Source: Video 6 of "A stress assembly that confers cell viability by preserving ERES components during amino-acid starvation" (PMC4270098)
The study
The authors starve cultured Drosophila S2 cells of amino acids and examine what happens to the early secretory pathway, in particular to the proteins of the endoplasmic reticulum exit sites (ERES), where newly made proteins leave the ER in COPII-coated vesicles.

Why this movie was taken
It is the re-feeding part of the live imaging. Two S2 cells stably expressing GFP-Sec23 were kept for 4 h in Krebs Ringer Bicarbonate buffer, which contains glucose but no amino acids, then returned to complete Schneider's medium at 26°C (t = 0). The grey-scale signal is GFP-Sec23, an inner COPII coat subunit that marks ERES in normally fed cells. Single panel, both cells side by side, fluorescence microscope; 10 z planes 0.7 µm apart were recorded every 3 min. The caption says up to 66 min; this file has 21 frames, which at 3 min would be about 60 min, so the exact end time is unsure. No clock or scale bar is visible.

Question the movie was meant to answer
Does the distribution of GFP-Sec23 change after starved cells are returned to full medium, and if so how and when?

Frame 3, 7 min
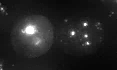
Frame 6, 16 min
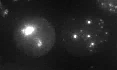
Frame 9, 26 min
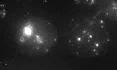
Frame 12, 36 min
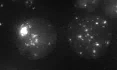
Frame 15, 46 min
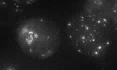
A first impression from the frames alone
GFP-Sec23 repeatedly forms hollow rings and curved strands during dispersal. Seen: grains line up around darker centres at several places and times. The smaller store becomes a perforated knot at 10 min; a small loop sits beside the large store at 26 min; an arc runs below the large store toward the smaller cluster at 30-33 min; a ring-like cluster appears at 46 min; and a compact ring appears at the far edge, away from the old stores, at 63 min. Established: fed exit sites are discrete puncta next to Golgi stacks. Inference: coat may load onto the surface of something unlabelled (a Golgi unit, a lipid droplet, a cup of ER, or a store core emptied of Sec23), so the stores may come apart along a template instead of dissolving as droplets. The notes mention rings individually but not that they recur. Chance overlap of puncta in a low-resolution projection is the main rival.

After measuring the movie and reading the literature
Broken rings after re-feeding: probably ordinary exit-site clusters
After starved fly cells are fed again, their ER exit sites sometimes line up in broken rings and strands, but none of the four rings singled out is clearly closed, and similar shapes also occur in cells that have only just left full medium.

What cannot be tested comes first. The movie has one colour and no depth, follows two re-fed cells, and has no live never-starved control. What lies inside a 'ring' is therefore unknown.

Starved S2 cells pack the coat protein Sec23 into round stores called Sec bodies. The reader saw that, after feeding, GFP-Sec23 seems to pass through hollow rings and strands, and suggested the stores come apart along a template.

Strands, knots and arcs are there, and the paper's stills show them. Closed rings are not: 0 of the 4 named has a clearly closed dark centre. The 10 min knot has a pocket a few grey levels deep with a weak wall, the 26 min loop leaks, the 46 min figure is a horseshoe and the 63 min ring has a gap.

A detector that finds planted rings of 2.5-3 px radius in 20 of 20, but none at 1.5 px, counted 11 enclosed pockets in 19 frames of the high-expressing cell. Its own grains, shifted by 0.7 px, give 9.6±3.3; shifted by 2 px, 5.7±1.8. Close packing is enough for this cell. It is not enough for its neighbour, which has 8 pockets where close packing gives 2.2±1.4. That is the strongest measurement against my reading, and a larger relative excess than in Video 1. In Video 1, the same line just after leaving full medium, there are 14 pockets in 4 frames, 4.3 per 100 grains against 1.4 and 1.7 in the re-fed cells. Pockets are thus not peculiar to dispersal, although brightness and grain density differ between movies and those cells are already in starvation buffer.

The source paper points the same way. By eye, 2 of 3 never-starved control cells in Figure 8-figure supplement 1 show small Sec16 rings or horseshoes, and re-fed cells show clusters and partial rings. The authors describe cup-shaped ER cradling the stores, but reversal only as return of the normal pattern. The nearest paper is PMC3044168, where ER stress gives ring-like Sec16 in S2 cells; beaded rings around the Golgi are known in plants.

I infer, at about 75%, that these two cells rebuild ordinary clustered, perhaps cup-shaped, exit sites. A dissolving template is left at about 8%: it is not supported, but the neighbour's excess and the saturated store prevent excluding it. Filming re-fed and fed cells alike with ER and Golgi markers in three dimensions would decide.

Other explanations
Rivals 1 and 2 are parts of the best explanation, so these numbers overlap with it.
1. Chance overlap of separate grains plus noise and video compression (about 35% as the sole cause of the named rings). For: pockets only 4-6 grey levels deep and open; left cell within the 0.7 px null. Against: right cell above all nulls.
2. Normal cup-shaped exit sites, real partial rings not specific to re-feeding (about 45%). For: cup-shaped ER at exit sites described by the authors; Drosophila exit sites described as cups; rings in fed fixed controls; excess in the right cell. Against: a cup cannot be resolved here.
3. Coat loading on the surface of a dissolving store, i.e. a template (about 8%). For: arc below the large store at 30-33 min; miniSec16 cradles Sec bodies; right-cell excess. Against: store saturated; the 63 min ring is far from both old stores; pockets in Video 1.
4. Coat around lipid droplets (about 2%). Against: 95% of Sec bodies do not co-localise with lipid droplets (Figure 2 legend). Re-fed cells were not stained.
5. ER-stress remodelling left over from starvation (about 5%). For: ER stressors give ring-like Sec16 in S2 cells. Against: fed controls show rings too.

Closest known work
Nearest: PMC3044168 (opened). In S2 cells Sec16 reorganises into semi-circular and ring-like structures under thapsigargin and, less, tunicamycin. Same: cell type and ring-like exit sites. Differs: drug stress, fixed cells, Sec16. Left as new: only that similar broken shapes are seen live with GFP-Sec23 during recovery, which the source paper's Figure 8A already prints.
PMC7322076 (opened): Arabidopsis, beaded rings of exit sites about 1.5 µm wide around cis-Golgi. Differs: plant, no starvation, two colours.
PMC13723486 (opened): Drosophila cup-shaped exit sites. Differs: fat body, no starvation.
PMC10112967 (opened): mammalian Sec bodies dissolve after stress; Sec16A shell around Sec13 in formed bodies. Differs: no rings on reversal in the passages read.
PMC8445602 (opened): Sec bodies in S2 cells resolve quickly; no ring statement in the passages read.
PMC7829582 (opened): review of Tango1 at Drosophila exit sites. PMC6517409 (search only): COPII subdomains in mammalian exit sites.

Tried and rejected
1. First decomposition: over-fitted noise (100-275 'grains' per frame), missed visible shapes; its 1 real against 40 null is discarded as invalid. 2. Second version (depth 6, 2 px jitter): left 4 against 0.9, right 1 against 0.1, fed Video 1 frames 8 against 1.4. All exceed the null, because that null scatters clusters; replaced by several jitter sizes and a sensitivity test. 3. Persistence: no recurrence at the same coordinates, without registration, so weak. 4. Depth and marker tests impossible on the posted file.

